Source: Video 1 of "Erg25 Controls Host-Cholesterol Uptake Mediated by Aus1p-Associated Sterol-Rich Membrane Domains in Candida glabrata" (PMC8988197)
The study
The authors knock down ergosterol biosynthesis genes in the pathogenic yeast Candida glabrata and examine uptake of host cholesterol, the sterol importer Aus1p and the organisation of the plasma membrane.

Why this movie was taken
To compare Aus1p with MCC/eisosomes, a known type of plasma membrane domain, in living cells. The file has no descriptive caption; from the text and colours it is taken to be the time-lapse that goes with Figure 7C. Wild-type cells (strain WT_Aus1G/Pil1R, no gene knocked down) carry Aus1p-GFP (green) and Pil1p-mCherry (magenta, marker of MCC/eisosomes), both tagged at their own genes, and were incubated with serum. Single two-colour panel, high-resolution confocal microscopy focused on the top surface of a cell; overlap of the two colours appears whitish. The figure's series was taken every 0.5 s; that this file has the same interval is assumed. No clock or scale bar is visible in the first and last frames.

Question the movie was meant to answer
How are Aus1p and Pil1p arranged relative to each other on the cell surface, and how does each behave over time?

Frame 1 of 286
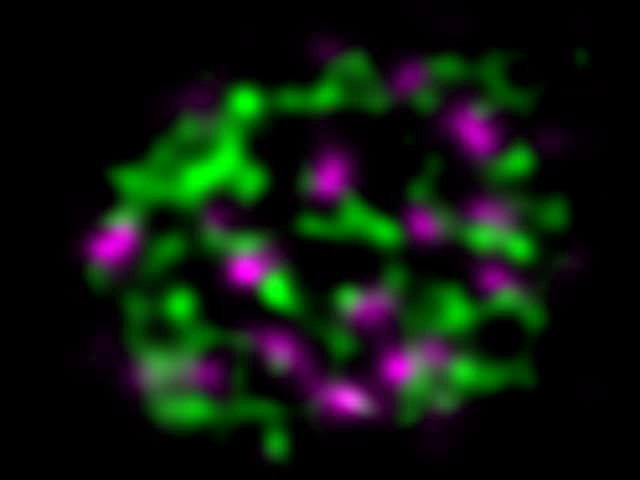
The plasma membrane of this *Candida glabrata* cell is already divided into distinct territories, with the sterol importer and the eisosome scaffold mostly occupying different ones. Aus1p is an ABC transporter that helps yeast take up sterol from outside, such as host cholesterol carried in serum; in this wild-type cell, ergosterol synthesis is intact. Pil1p is a BAR-domain protein that, in budding yeast, assembles on the cytoplasmic face of the membrane and shapes it into the short furrows of MCC/eisosomes, which stay in place for many minutes.

On the upper surface, Aus1p-GFP forms an irregular, partly connected network of patches and strands, densest near one edge and separated by gaps with little signal. Pil1p-mCherry marks roughly fifteen to twenty compact, separate spots, as expected for eisosomes. Many sit in gaps of the Aus1p network or directly against its strands; in the close-up, one bright eisosome is flanked by Aus1p on two sides. A few show mixed signal, but blur between neighbours this close could produce that without true sharing.

One frame cannot show mobility. The series will test whether Aus1p domains rearrange while eisosomes stay anchored, and whether their separation persists. Aus1p's position alone does not report sterol transport.

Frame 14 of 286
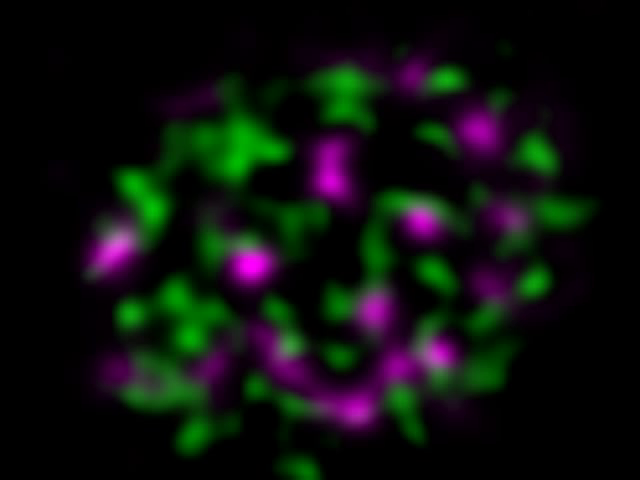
Aus1p domains have rearranged while most eisosomes have kept their places, the first sign that the two differ in mobility. The dense Aus1p region at one edge has split into smaller patches, the bright patch beside one strong eisosome has gone, and a curved Aus1p strand now hugs an eisosome on the opposite side. Most Pil1p spots can be matched to their earlier positions, as expected for a scaffold holding a furrow. A few changed: the central spot lengthened and several lower ones now merge into an arc, perhaps from slight focus or local shifts.

The change occurs as a single early step, then the picture stays the same, so the file probably repeats each recorded image and this may be only one acquisition interval. Lateral movement of Aus1p within the membrane could cause the change, but noise in a weak signal, sharpened by image processing, could also redraw the pattern, and one step cannot separate them. The two proteins still lie mostly side by side. Aus1p's total signal has fallen by about a third while Pil1p's has hardly changed, possibly from GFP bleaching, so this is not evidence of its removal.

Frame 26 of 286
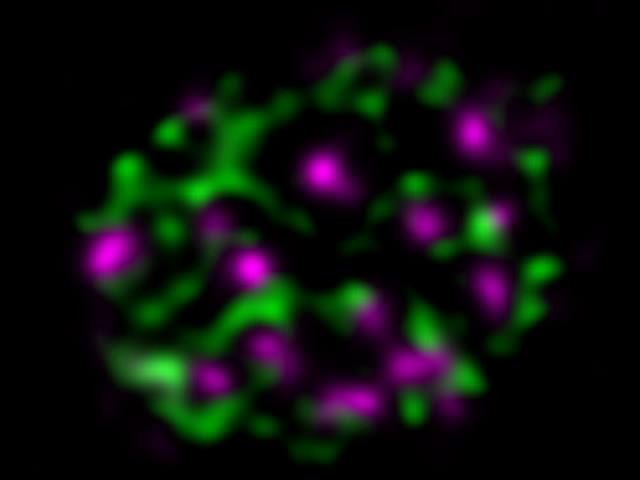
Aus1p has reorganised again while the eisosomes held their ground, so its mobility may show in a second step, after which the picture again stays unchanged. Below the brightest eisosome, a cluster of small Aus1p patches has given way to a curved strand running between that eisosome and the next. Aus1p has left the bright eisosome's upper side and now touches its lower side. Nearby, a compact Aus1p patch has become a branched strand curving past the central eisosome.

The central Pil1p spot is compact again and much of the lower arc has resolved into separate spots, so the earlier elongation and merging were probably focus or noise, not eisosome remodelling. Aus1p's total signal is only about 6% lower than before, but it has not regained the third it lost at the first step, so bleaching remains possible.

Mixed signal at the edge eisosome has largely cleared, while another now has Aus1p overlapping one side. Aus1p probably moves through membrane around the anchored furrows, making brief contacts. Reshaping this extensive in one interval is fast for a yeast membrane protein, so noise probably adds to it.

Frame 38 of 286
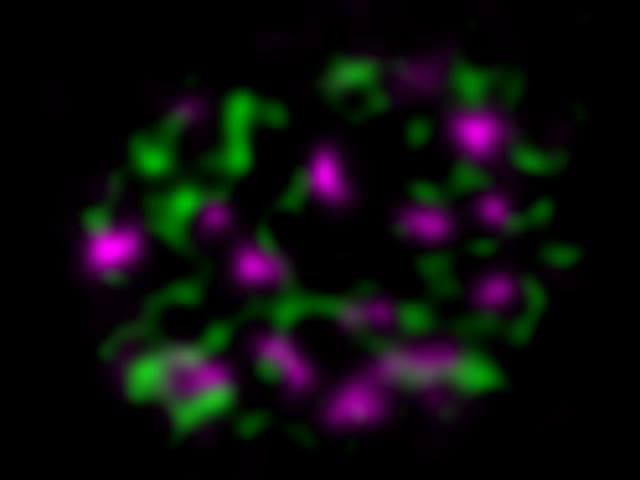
The Aus1p network has broken up and reconnected in a third step, while the eisosomes again remain in recognisable places. The broad branched Aus1p domain has split into separate patches. The thick strand below the brightest inner eisosome has thinned and now runs sideways to the next eisosome. Aus1p has also reached the central eisosome, which had been surrounded by a clear gap, so that gap was not a permanent exclusion zone.

Contacts look short-lived: the Aus1p patch overlapping an eisosome on one side of the cell has gone, leaving the Pil1p spot intact. Elsewhere, Aus1p now flanks a lower eisosome, with mixed signal at their border. This favours chance encounters over stable binding. Aus1p has also lost about another quarter of its signal while Pil1p has barely dimmed, as bleaching of GFP could produce.

The central Pil1p spot is elongated again, supporting fluctuation rather than furrow growth. Transporters in the budding yeast plasma membrane diffuse at about 0.0005 µm²/s [PMC5799302], only some 0.03 µm in half a second. Aus1p moving that slowly could not redraw its pattern this far in one interval, so either it is unusually mobile or noise and processing produce much of the change.

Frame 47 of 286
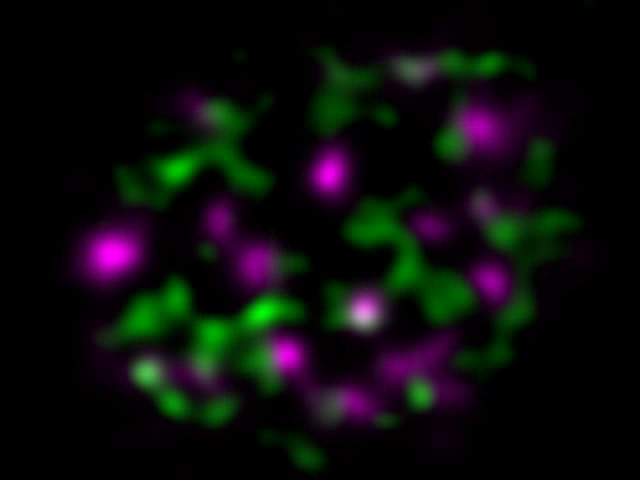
Aus1p has redistributed in a fourth step and now coincides with an eisosome, showing that its separation from Pil1p is a strong tendency rather than absolute exclusion. The lower inner eisosome, previously touched by the end of an Aus1p strand, has a whitish centre where both signals peak. Aus1p may have briefly entered the furrow, or may only be passing its rim too closely to be resolved; whether the overlap lasts will help tell whether it is stable association.

Elsewhere, Aus1p has withdrawn from the bright edge eisosome and from the small inner one, while a new branched domain occupies membrane right of centre that was largely empty. That gap was therefore accessible to Aus1p, not a fixed barrier.

Most Pil1p spots remain in place despite these changing neighbours, and the central one is compact again. Pil1p has weakened in the lower-left cluster, but near the cell's curved edge this is probably focus or noise rather than eisosome disassembly.

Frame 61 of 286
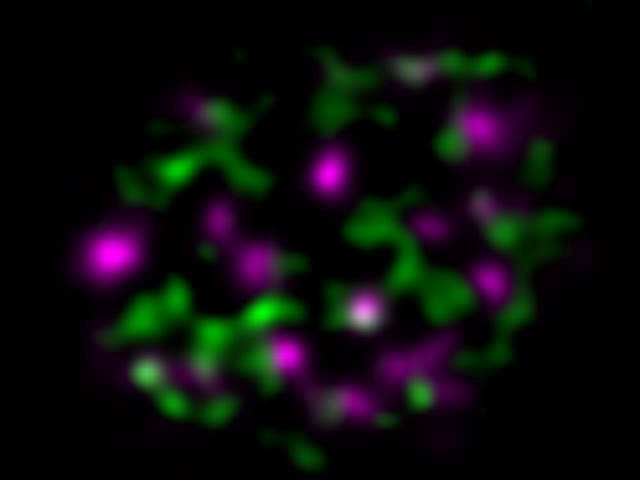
Neither Aus1p nor Pil1p has visibly moved: every Aus1p strand and every eisosome keeps the same place, shape and brightness as in the last note. A living membrane would show at least small fluctuations, so this is almost certainly the same recorded image held on screen, not a pause in Aus1p movement.

The overlap of Aus1p with the lower inner eisosome therefore still counts as a single observation, and its apparent persistence is no evidence that Aus1p is retained in the furrow. Within that spot, the Aus1p contribution is stronger toward the lower side while Pil1p dominates above, so the two signals are slightly offset. That fits Aus1p lying at the eisosome's rim, blurred into it, at least as well as true entry into the furrow. The next real change will show whether the contact lasts.

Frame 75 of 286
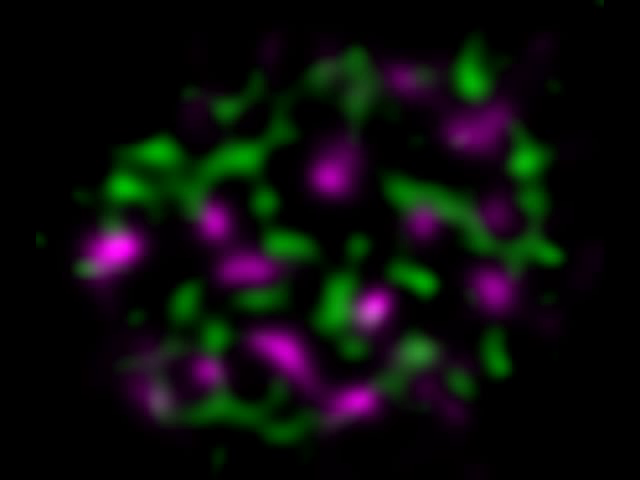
Aus1p has redistributed in a fifth step, and its overlap with the lower inner eisosome has largely resolved into side-by-side contact. Pil1p stays almost in place there, while its whitish centre has faded to a faint mixed signal and a thick Aus1p patch now lies along one flank. This favours Aus1p passing close to the furrow over stable residence inside it, though a brief entry remains possible.

The dense Aus1p patches at the lower left have given way to small islands, and a long strand now skirts two eisosomes on the right. In the close-up, Aus1p lies both above and below one eisosome without filling it.

Pil1p at the lower left is distinct again, supporting focus or noise rather than disassembly. Several eisosomes look elongated, probably fluctuation too. One diffuse Pil1p area at the lower right has faded where Aus1p now appears; whether it returns will show if that was a real eisosome.

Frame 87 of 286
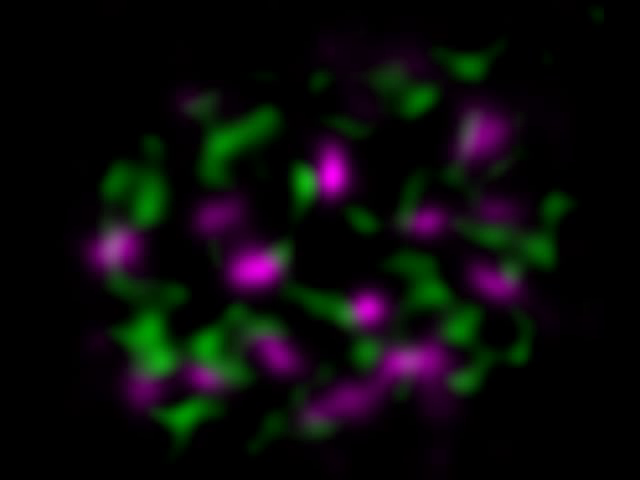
Aus1p has redistributed in a sixth step around mostly stationary eisosomes, and its overlap with the lower inner eisosome has ended. That Pil1p spot is still in place, now nearly free of mixed signal, with only the tip of an Aus1p strand touching it. The contact was therefore transient, as expected if Aus1p passes by rather than being held there.

Pil1p has reappeared strongly at the lower right, next to the area where it had faded, with a whitish centre where an Aus1p patch lay before. This is probably a real eisosome whose signal fluctuated, since assembly of a new one in a single interval is unlikely. Mixed signal has also returned at the left edge eisosome, so brief or unresolved contacts recur at different sites.

Aus1p's upper-left network has separated into patches, while dense domains have re-formed at the lower left. The central eisosome, previously largely clear on that side, now has Aus1p against its flank. Neighbouring Pil1p spots brightened and dimmed without moving, consistent with focus or noise.

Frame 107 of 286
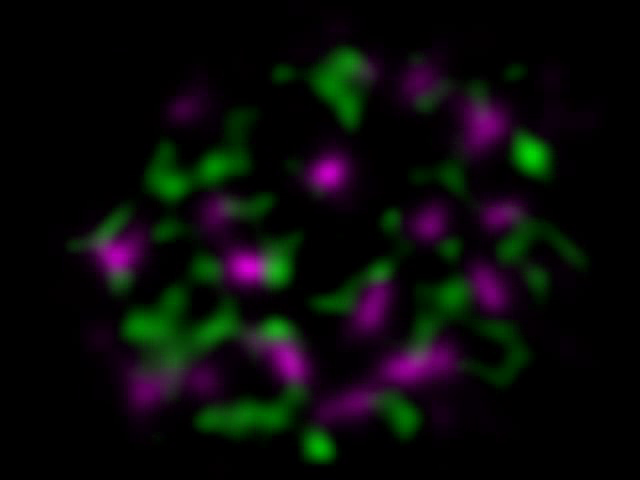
Aus1p has reorganised twice more around eisosomes that stay in recognisable places. First it gathered into a nearly continuous dense band on the left and lower left; in the next step that band broke into patches. Two Aus1p domains kept roughly their places through this second step: a triangular domain at the top and a compact patch beside the upper-right eisosome. This continuity suggests that real clusters can outlast one interval and that noise does not explain the whole pattern.

The bright inner eisosome shows the contrast best: Aus1p moved from one upper side to the other, then to patches on both flanks, while the Pil1p spot stayed put. At the elongated lower eisosome, the two signals briefly merged into a whitish spot, then separated, leaving Pil1p between two Aus1p patches. Repeated loss of overlap with Pil1p still present supports transient contact at furrow edges, though brief entry cannot be excluded. Pil1p's brightness and outline still fluctuate, without clear evidence of eisosome assembly or disassembly.

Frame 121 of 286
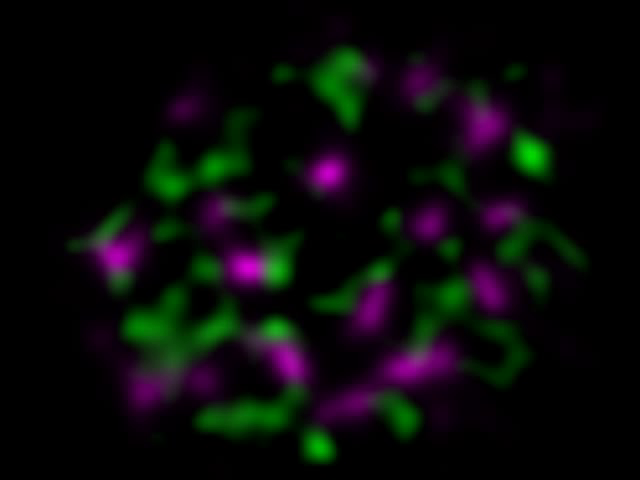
Neither Aus1p nor Pil1p has moved: each Aus1p patch and eisosome keeps its position, outline and brightness, so this is almost certainly the same recorded image still on screen. It adds no time for the membrane, and the apparent stillness of Aus1p, including its triangular domain and the compact patch beside the upper-right eisosome, is not evidence of anchoring or longer-lived clusters.

The held image does show how the two proteins share the surface at one moment. Aus1p abuts many eisosomes at an end or flank, with mixed signal confined mostly to narrow borders, while the upper central eisosome stands almost free of it. Aus1p therefore does not need to touch every furrow, which fits chance contact in a crowded membrane better than obligatory binding to eisosomes, although one image cannot measure how long any contact lasts.

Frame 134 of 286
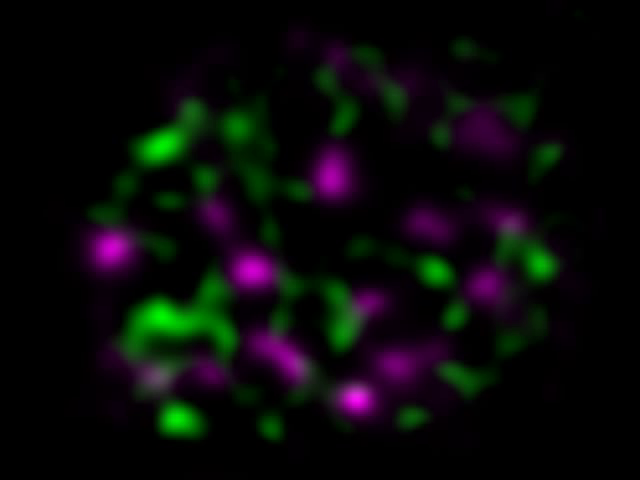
Aus1p has redistributed in one more step around eisosomes that mostly keep their places. The triangular domain at the top has broken into thin strands and the compact patch beside the upper-right eisosome has shrunk, so the clusters that outlasted one interval were not long-lived. The dense Aus1p region at the lower left persists but is reshaped into an arch, suggesting that this area stays enriched while its pattern changes.

Aus1p's contacts have turned over too. The strong patch beside the bright inner eisosome has given way to weak signal, the left-edge eisosome has lost most of its mixed signal, and the upper central one, almost free before, now has Aus1p at its flank. Contact at changing sites again fits passing encounters.

Pil1p has dimmed at two upper-right eisosomes, while an elongated lower one now looks compact and bright. Aus1p also weakened at the upper right, so a slight focus change is more likely there than eisosome disassembly.

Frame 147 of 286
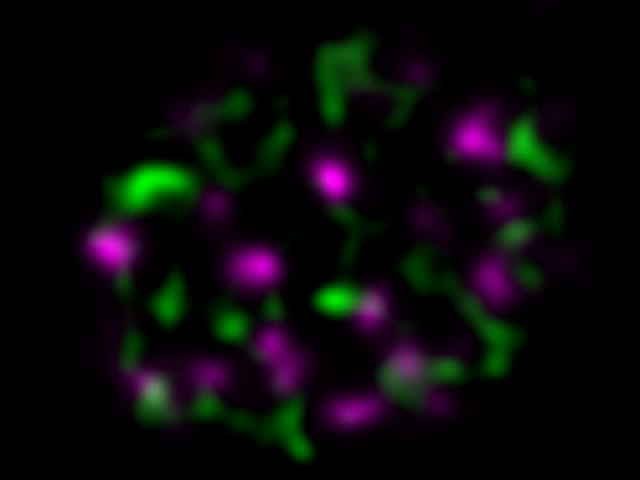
Aus1p has reorganised in another single step, while most eisosomes can still be matched to their earlier positions. The dense Aus1p arch at the lower left has broken into small, separate patches, so my earlier suggestion that this area stays enriched does not hold. Aus1p now forms a thick arc just above the left-edge eisosome, where a bright compact patch had lain a little farther off, and a broad domain at the top, where there had been only thin strands.

Pil1p is bright again at the large upper-right eisosome, in nearly the same place, so its dimming was a signal fluctuation rather than disassembly. Other Pil1p spots nearby remain weak, so a shared focus change cannot be the whole explanation.

Aus1p contacts differ between eisosomes. The bright inner one is now almost free of Aus1p, and a lower-right one has gained an overlapping patch, offset to one side. Two others kept mixed signal through this step: one at the lower left, and the lower inner eisosome, where the strong overlap seen earlier had cleared and mixed signal has now returned beside a bright Aus1p patch. Some contacts may therefore last longer than one interval, or Aus1p may have returned by chance.

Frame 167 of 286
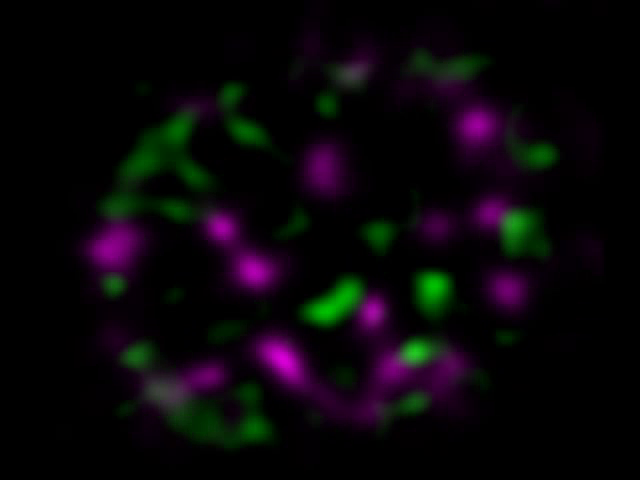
Aus1p has reorganised in two more steps around eisosomes that mostly keep their places. At the upper left, its thick arc first became a zigzag cluster, then a network of thinner strands. The bright inner eisosome briefly gained mixed signal on one edge and lost it at the next step, with Pil1p still in place, another short-lived contact.

The two contacts I thought might last did not hold unchanged: the lower-left one became mostly side by side before mixing again, while the lower inner eisosome lost most of its mixed signal. Aus1p nevertheless stayed near the latter, changing from a patch to a branched strand and back to a thick patch. At the lower-right eisosome, Aus1p overlapped in all three images but shifted position, ending between two Pil1p lobes. Some neighbourhoods may therefore stay occupied while Aus1p within them moves or exchanges.

Aus1p's total signal has fallen by about a third over these two steps, and Pil1p's by about a tenth, so Aus1p is fading faster, probably in part by bleaching. Pil1p has dimmed at the upper central eisosome and brightened at the small inner one. Its lower spots blur into an arc again, probably through signal fluctuation rather than furrow remodelling.

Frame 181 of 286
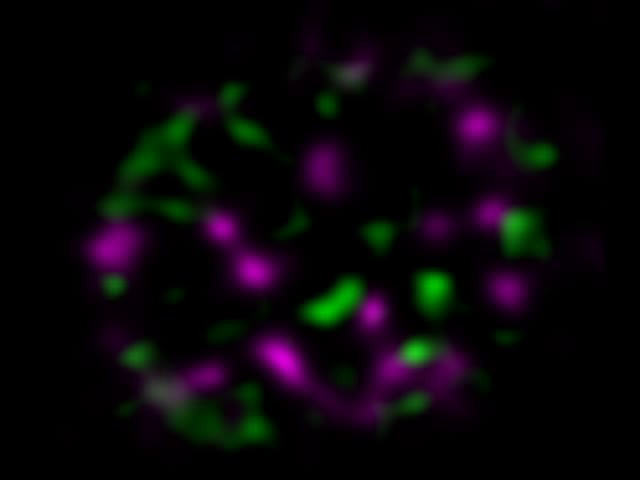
Neither Aus1p nor Pil1p has moved: every Aus1p strand and every eisosome keeps its place, outline and brightness, so this is almost certainly the same recorded image still on screen. It adds no time for the membrane, and the Aus1p overlap at the lower-right eisosome still counts as three observations, not a longer stay.

The held image does show that Aus1p's two brightest domains differ in their surroundings. The thick curved one ends against the lower inner eisosome with a sharp border, while the compact one to its right lies in membrane with no Pil1p touching it. Aus1p can therefore concentrate without an eisosome beside it, so furrows are probably not what gathers it. The lower-right patch, between two Pil1p lobes, may lie in flat membrane between two neighbouring furrows too close to resolve, rather than inside one.

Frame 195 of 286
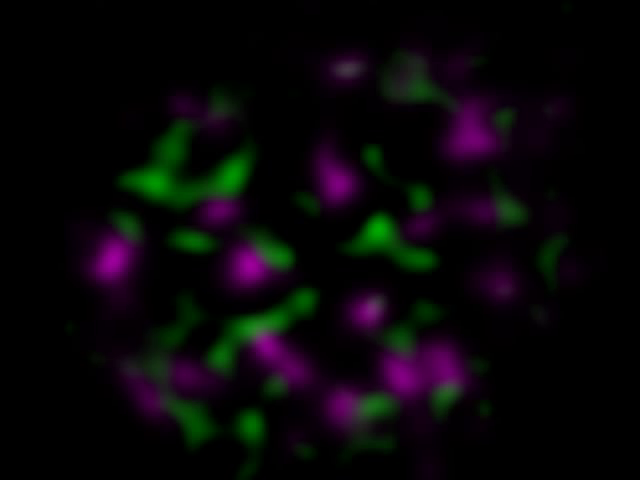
Aus1p has redistributed in a single step around eisosomes that mostly hold their places. Its two brightest domains, the thick curved one and the compact one to its right, have both gone. Aus1p now forms a strand crossing the end of the elongated lower eisosome and a branched domain right of centre, where only a small patch lay before. Even dense Aus1p gatherings are therefore short-lived, although the upper left stays occupied, its thin network now a thick V-shaped domain.

At the lower right, Aus1p has left the space between the two Pil1p lobes and now touches their outer edges. The lobes appear as two distinct spots, which supports neighbouring furrows with accessible membrane between them. The bright inner eisosome has gained Aus1p along one flank, while the lower inner one has exchanged its sharp-bordered neighbour for a weak, off-centre overlap, again unresolved between rim and furrow.

Pil1p's lower arc has separated into spots once more, so its merging was probably signal fluctuation.

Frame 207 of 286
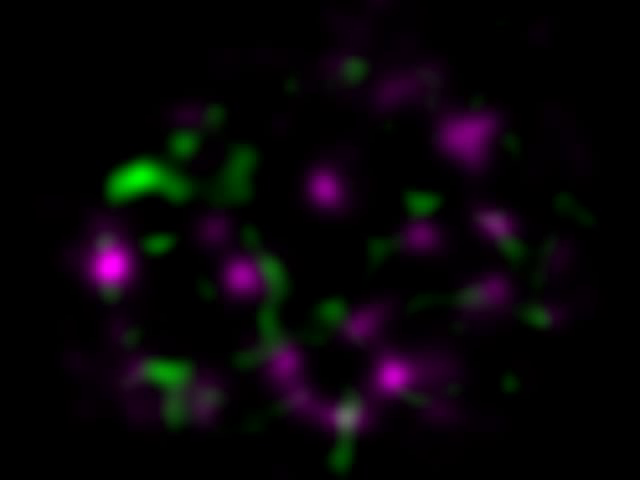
Aus1p has reorganised in another single step, while the eisosomes have shifted together by about 2-3% of the cell's visible width and kept their arrangement. A joint shift like this means the cell or its focused surface moved slightly, not that furrows became mobile. The V-shaped Aus1p domain at the upper left has split into a dense arched patch and a weaker separate one, and the branched domain right of centre has almost gone. The strand that crossed the end of the elongated lower eisosome now runs from that eisosome up to the bright inner one, skirting its flank. Aus1p was on this flank before, so the contact either lasted one interval or was renewed as its neighbourhood changed.

Aus1p now overlaps the lowest eisosome, giving it a whitish centre, and lies at both ends of the left-edge eisosome. Whether these are rim contacts or entry into the furrow remains unresolved.

Pil1p has brightened at the left edge, while one of the two lower-right lobes has faded and the other persists. Such independent changes fit separate eisosomes, but one dim image does not show disassembly. The lower spots again blur into an arc, probably another signal fluctuation.

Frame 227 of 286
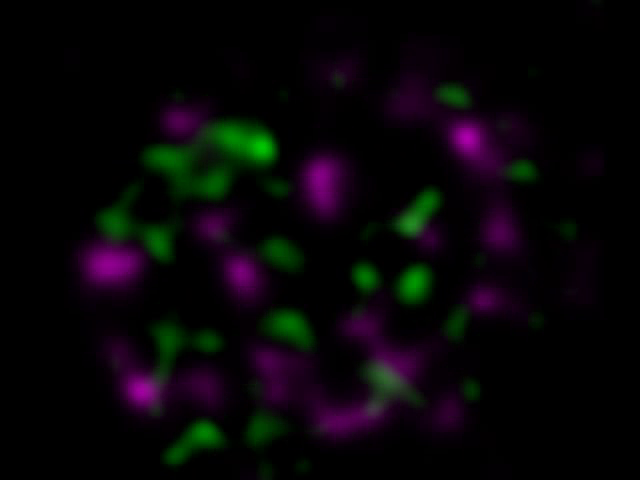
Aus1p has reorganised in two more steps around eisosomes that mostly hold their places. At the upper left, its arch gave way to a compact, very bright domain with a dim fringe, then to a branched network reaching the left-edge eisosome. Aus1p has occupied this region in every distinct image since its thick arc appeared there, so local enrichment probably outlasts any individual cluster, perhaps through exchange within a favourable membrane area or biased delivery.

Aus1p left the bright inner eisosome's flank at the first step, ending that contact. At the lower right it first formed a long strand alongside an elongated Pil1p signal, then a branched patch partly overlapping it, so the same neighbourhood shows both side-by-side contact and unresolved overlap. Mixed signal at the lower left appeared and then largely cleared, leaving a distinct Pil1p spot touched by a thin Aus1p strand.

Pil1p at the large upper-right eisosome dimmed and recovered nearly in place, again arguing against disassembly.

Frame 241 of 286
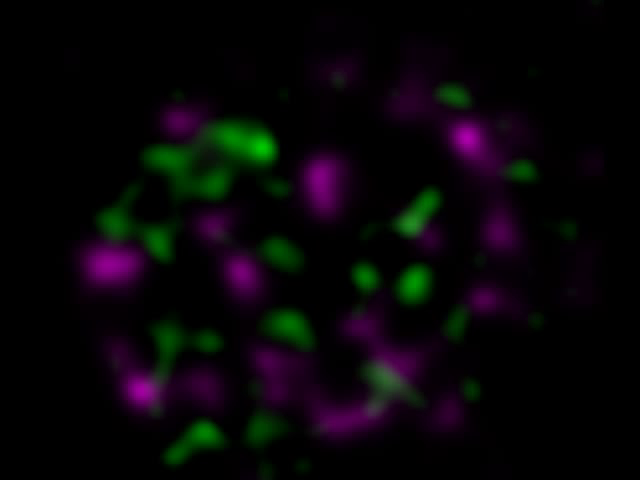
Neither Aus1p nor Pil1p has moved: every Aus1p patch and eisosome keeps its place, outline and brightness, so this is almost certainly the same recorded image still on screen. It adds no time for the membrane, and the Aus1p overlap at the lower right gains no evidence of lasting longer.

The held image does show that eisosomes cannot explain all the gaps in Aus1p. The loop enclosed by its upper-left network contains no visible Pil1p, and a broad area between the upper central eisosome and the rod-shaped Aus1p patch to its right is nearly empty of both proteins. Other membrane components probably occupy such areas; in budding yeast, Pma1p and other proteins fill separate domains outside eisosomes. Sparse Aus1p, or processing that suppresses weak signal, could also leave them dark. The side-by-side pattern may therefore partly reflect Aus1p's own clustering, as well as its tendency to stay out of furrows.

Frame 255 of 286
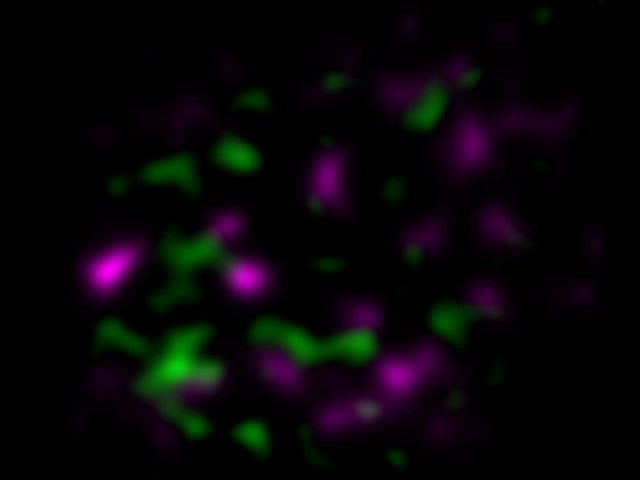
Aus1p has reorganised in another single step while most eisosomes stay in recognisable places. Its upper-left network has broken into two modest patches, and the densest domain is now a branched one at the lower left. Aus1p remains at the upper left, but my suggestion of lasting enrichment there is weaker. Right of centre, the rod and round patches have almost gone, leaving membrane with little Aus1p or Pil1p.

At the lower right, Aus1p has left the eisosome it overlapped; Pil1p persists there as a bright, nearly clear spot, again favouring transient contact. Aus1p now bridges the small and bright inner eisosomes, with mixed signal only at their borders, while a long wavy strand threads between two lower ones. Such paths fit movement through membrane between anchored furrows.

Pil1p has brightened at the left edge but nearly vanished from the lower-left spot beneath the new Aus1p domain. Signal fluctuation is likelier than displacement or disassembly; Pil1p's return would support that.

